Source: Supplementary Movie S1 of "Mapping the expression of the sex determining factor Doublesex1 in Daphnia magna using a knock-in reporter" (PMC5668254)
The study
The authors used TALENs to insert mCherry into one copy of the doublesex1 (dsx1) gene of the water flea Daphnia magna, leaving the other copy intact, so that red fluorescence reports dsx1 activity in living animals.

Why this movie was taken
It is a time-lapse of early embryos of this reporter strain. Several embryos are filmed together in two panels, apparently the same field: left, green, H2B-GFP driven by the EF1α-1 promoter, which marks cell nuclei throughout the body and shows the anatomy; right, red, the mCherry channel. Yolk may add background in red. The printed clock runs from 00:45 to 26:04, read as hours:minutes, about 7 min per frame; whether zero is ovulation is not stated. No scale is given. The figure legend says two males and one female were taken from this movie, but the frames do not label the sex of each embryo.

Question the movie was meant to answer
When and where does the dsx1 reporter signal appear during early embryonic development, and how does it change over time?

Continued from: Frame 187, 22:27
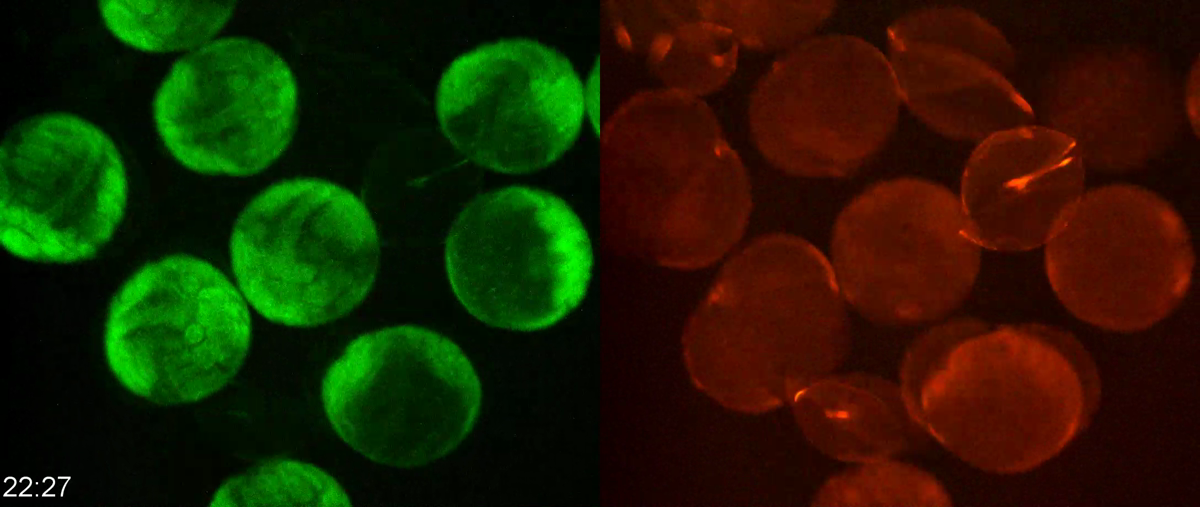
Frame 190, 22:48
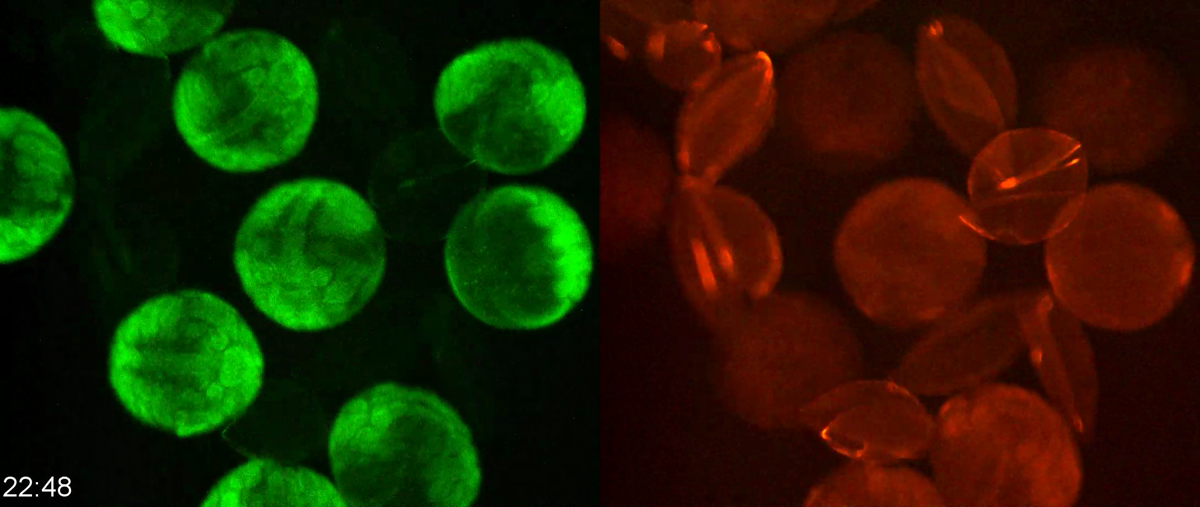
Shedding now sweeps through most of the remaining embryos. By 22:34 the far-left, upper-left and lower-right embryos have moved clear, with new empty sacs nearby, and between 22:41 and 22:48 the lower-left embryo turns sharply, leaving folded membrane behind. Release has two steps: the shell splits suddenly, as expected under tension, but escape can lag, since the lower-left embryo had been bulging inside its loosened membrane since 22:06. The final exit takes at most one frame.

The turned lower-left embryo shows bilateral H2B-GFP anatomy: a broad lobe flanked by two small round buds, with a midline band and parallel grooves behind. The lobe is probably the labrum, the unpaired flap over the mouth, with the segmented trunk behind; the position and shape of the buds fit the large mandible buds described for this species (PMC4108089).

Losing the membrane also sharpens the *dsx1* readout. The upper-left and lower-left embryos dim by about 15 to 20% in the mCherry channel, so the membrane had added to their signal, and the lower-left embryo's exposed head lacks foci, making it a probable female. The freed lower-right and central embryos stay roughly 1.5 to 2 times brighter, suggesting reporter in their tissue and probable male identity, although neither shows clear head foci from this angle.

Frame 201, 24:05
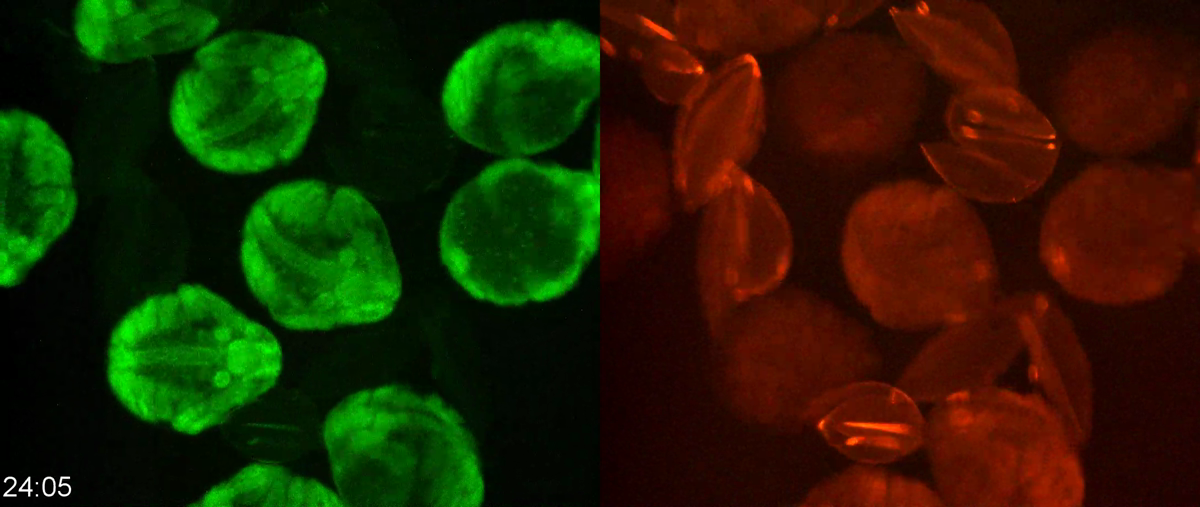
With the outer membrane gone, the embryos are drawing out a body axis, as this species is known to do once the chorion is shed (PMC4108089). The lower-left, upper-left and central embryos start to taper slowly, then by 24:05 become distinctly pear-shaped, each with a head at the narrow end, two small buds beside it and a midline trunk band between notched flanks. Growth and folding of head and limb primordia probably drive this; the late acceleration in several embryos may also reflect loosening of an inner membrane, which is not visible. The right-hand embryo sheds too: a loose envelope surrounds it at 22:55 to 23:02 and is off it by 23:09. Its yolk rim becomes scalloped by 24:05.

The central embryo now has two small mCherry foci flanking its head, while the similarly exposed heads of the upper-left and lower-left embryos have none. This strengthens the central embryo as a probable male and supports *dsx1* activity in paired head structures, plausibly the first antennae. The right-hand embryo keeps its sites after shedding: one on the yolk-rich side away from its H2B-GFP-bright tissue and others along that tissue. They therefore belong to the embryo, not the membrane.

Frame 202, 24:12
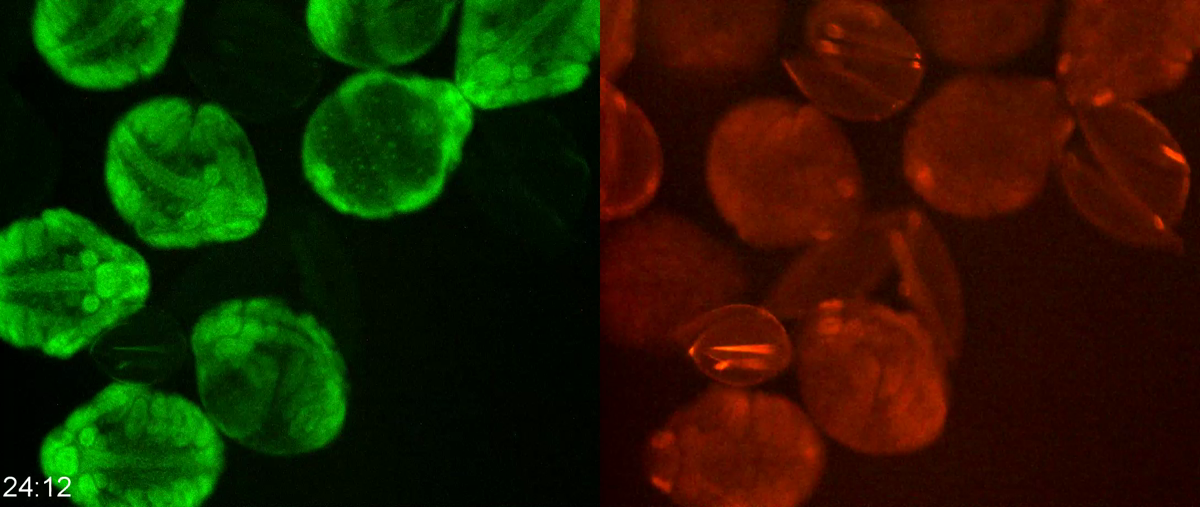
The embryos did little in these seven minutes. All of them and their shed membranes move together, keeping their spacing, so the stage shifted rather than the animals. The new view does bring in more anatomy. The bottom embryo now shows the same body plan as the lower-left one: a tapered head with a central lobe, probably the labrum, a round mandible-like bud on each side, a midline trunk band and finger-like limb buds along the flank. Limb budding is therefore well advanced.

The bottom embryo shows *dsx1* reporter in three regions. Paired mCherry foci flank its central head lobe just ahead of the round buds, as the central embryo's do, so first-antenna primordia are the likely site. Another focus lies at the front of the row of flank limb buds, probably the first thoracic limb, and one marks the tail end. Other work reports this reporter in the male's first antennae, first thoracic limb and posterior growth zone (PMC9043111), so the match makes this embryo a probable male. The lower-left embryo's equally exposed head still has none. The right-hand embryo, now pear-shaped, has a strong focus at its blunt tail end and weaker ones near its narrow head, the same two ends of the pattern. The upper-right embryo, now better seen, also has two spots near its head, though shed membrane touches one.

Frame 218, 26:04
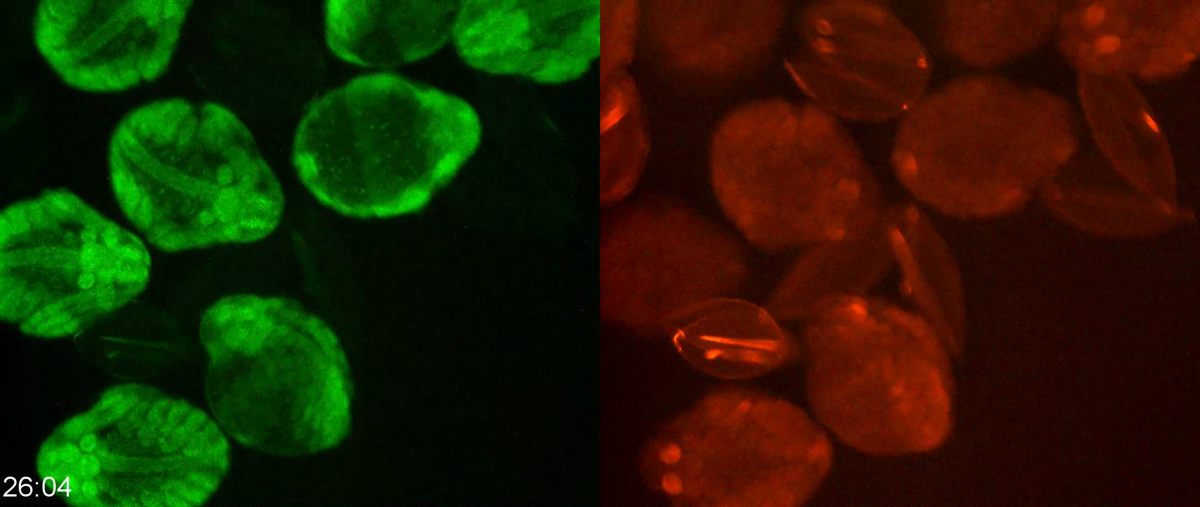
The embryos are subdividing their heads into paired appendage buds, and the *dsx1* reporter is settling into one of those pairs. In the lower-left embryo, H2B-GFP at first shows one pair of round buds beside the central head lobe. By 25:08 a second pair stands out just ahead, and both pairs are distinct by 25:29, probably through local growth, with slight tilting helping. The new pair, probably first antennae, carries no mCherry foci here, although comparable sites in the bottom embryo grow steadily brighter and rounder. Both sexes would thus build these buds, with *dsx1* active there only in males. The bottom embryo also keeps its limb-bud and tail-end signals, so activity is regional along the whole axis.

The upper-right embryo has turned and cleared its shed membrane; two strong paired foci now make it a probable male. The lower-right embryo rolls between about 24:54 and 25:15, merging its two head foci into one, while reporter-bright streaks persist over its limb-bearing trunk. The right-hand embryo keeps a strong focus at its blunt end, opposite the head, with fainter ones at the narrow end. That end is not antennal, but the posterior growth zone is a known *dsx1* domain in males (PMC9043111), so this focus supports rather than weakens its reading as male.

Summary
*Daphnia* eggs build the body on yolk, and environmentally set sex acts later, through local *dsx1* activation. H2B-GFP resolves nuclei by 03:26, and near-synchronous divisions, first about every half hour and then slowing to an hour, give roughly 500 to 700 surface nuclei by 06:00. Each embryo swells by about 11% in diameter by 04:01. A near-continuous blastoderm forms by 06:42. Compact, ring-like patches at 07:52 mark probable gastrulation, and bright tissue then shifts, in most embryos that showed a patch, back toward its gastrulation side by 13:00. Lobes appear by 15:41 and segmental grooves from 17:19.

Between about 21:52 and 23:09 most embryos shed an outer membrane, leaving empty sacs. By 24:05 several have tapered into a pear shape with head, midline trunk band and flank limb buds. Two pairs of head buds are distinct in the lower-left embryo by 25:29, probably first antennae ahead of mandibles.

The mCherry channel begins as yolk background, splits the embryos into six that brighten and four that do not during gastrulation, forms foci around 17:19–17:54, and ends with head, limb and tail foci in probable males.

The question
The movie largely answers this. No reporter is separable from yolk through blastoderm formation. From about 08:20–09:25, six embryos pull away from the four dim ones, reaching 7–28% above their shared trend by 10:33 and about 25–50% by 13:00, with local rises near the gastrulation side or rim. This agrees with other work placing the first visible signal at the gastrulation site around 11 hours after ovulation (PMC9043111), although the movie's zero is not stated. Paired foci form by 19:32; membrane glare confuses 21:59–22:48. After shedding, paired foci flank the head in the central, bottom and upper-right embryos, probably in first-antenna primordia, and the bottom pair brightens to the end. The bottom embryo also has foci at the front limb bud and tail, and the right-hand embryo at its tail, matching known male domains in the first thoracic limb and posterior growth zone. The four dim embryos, including the lower-left one with a well-exposed head, are probable females. Sex is unlabelled, and mCherry maturation means transcription began earlier.

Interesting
First, the embryos split in overall mCherry brightness some eight hours before foci appear. The four dim ones also began with the stronger yolk signal, so they may come from a different clutch, and clutch differences could add to the split. Confidence that the later divergence is reporter is fairly high, because it coincides with gastrulation and becomes local. Reporter-free siblings and *dsx1* RNA measured embryo by embryo would test this.

Second, embryos of both reporter levels shed within about 80 minutes. The shell splits suddenly, but escape may follow within minutes or, in the lower-left embryo, about 40 minutes later. Shedding may follow a developmental timer plus internal swelling pressure, independent of sex. I am confident in the abruptness, less so in the cause. Changing medium osmolarity, or filming embryos singly, would separate pressure, timing and neighbour contact.

Third, the right-hand embryo's rim arc appears by about 12:46, creeps along the rim, and a focus ends at the tail after shedding. It may be the population that other work shows moving from the blastopore to the posterior growth zone, which could supply male-specific limb cells. Confidence is moderate, since rotation could mimic movement. Photoconverting these cells and tracing their descendants would decide.

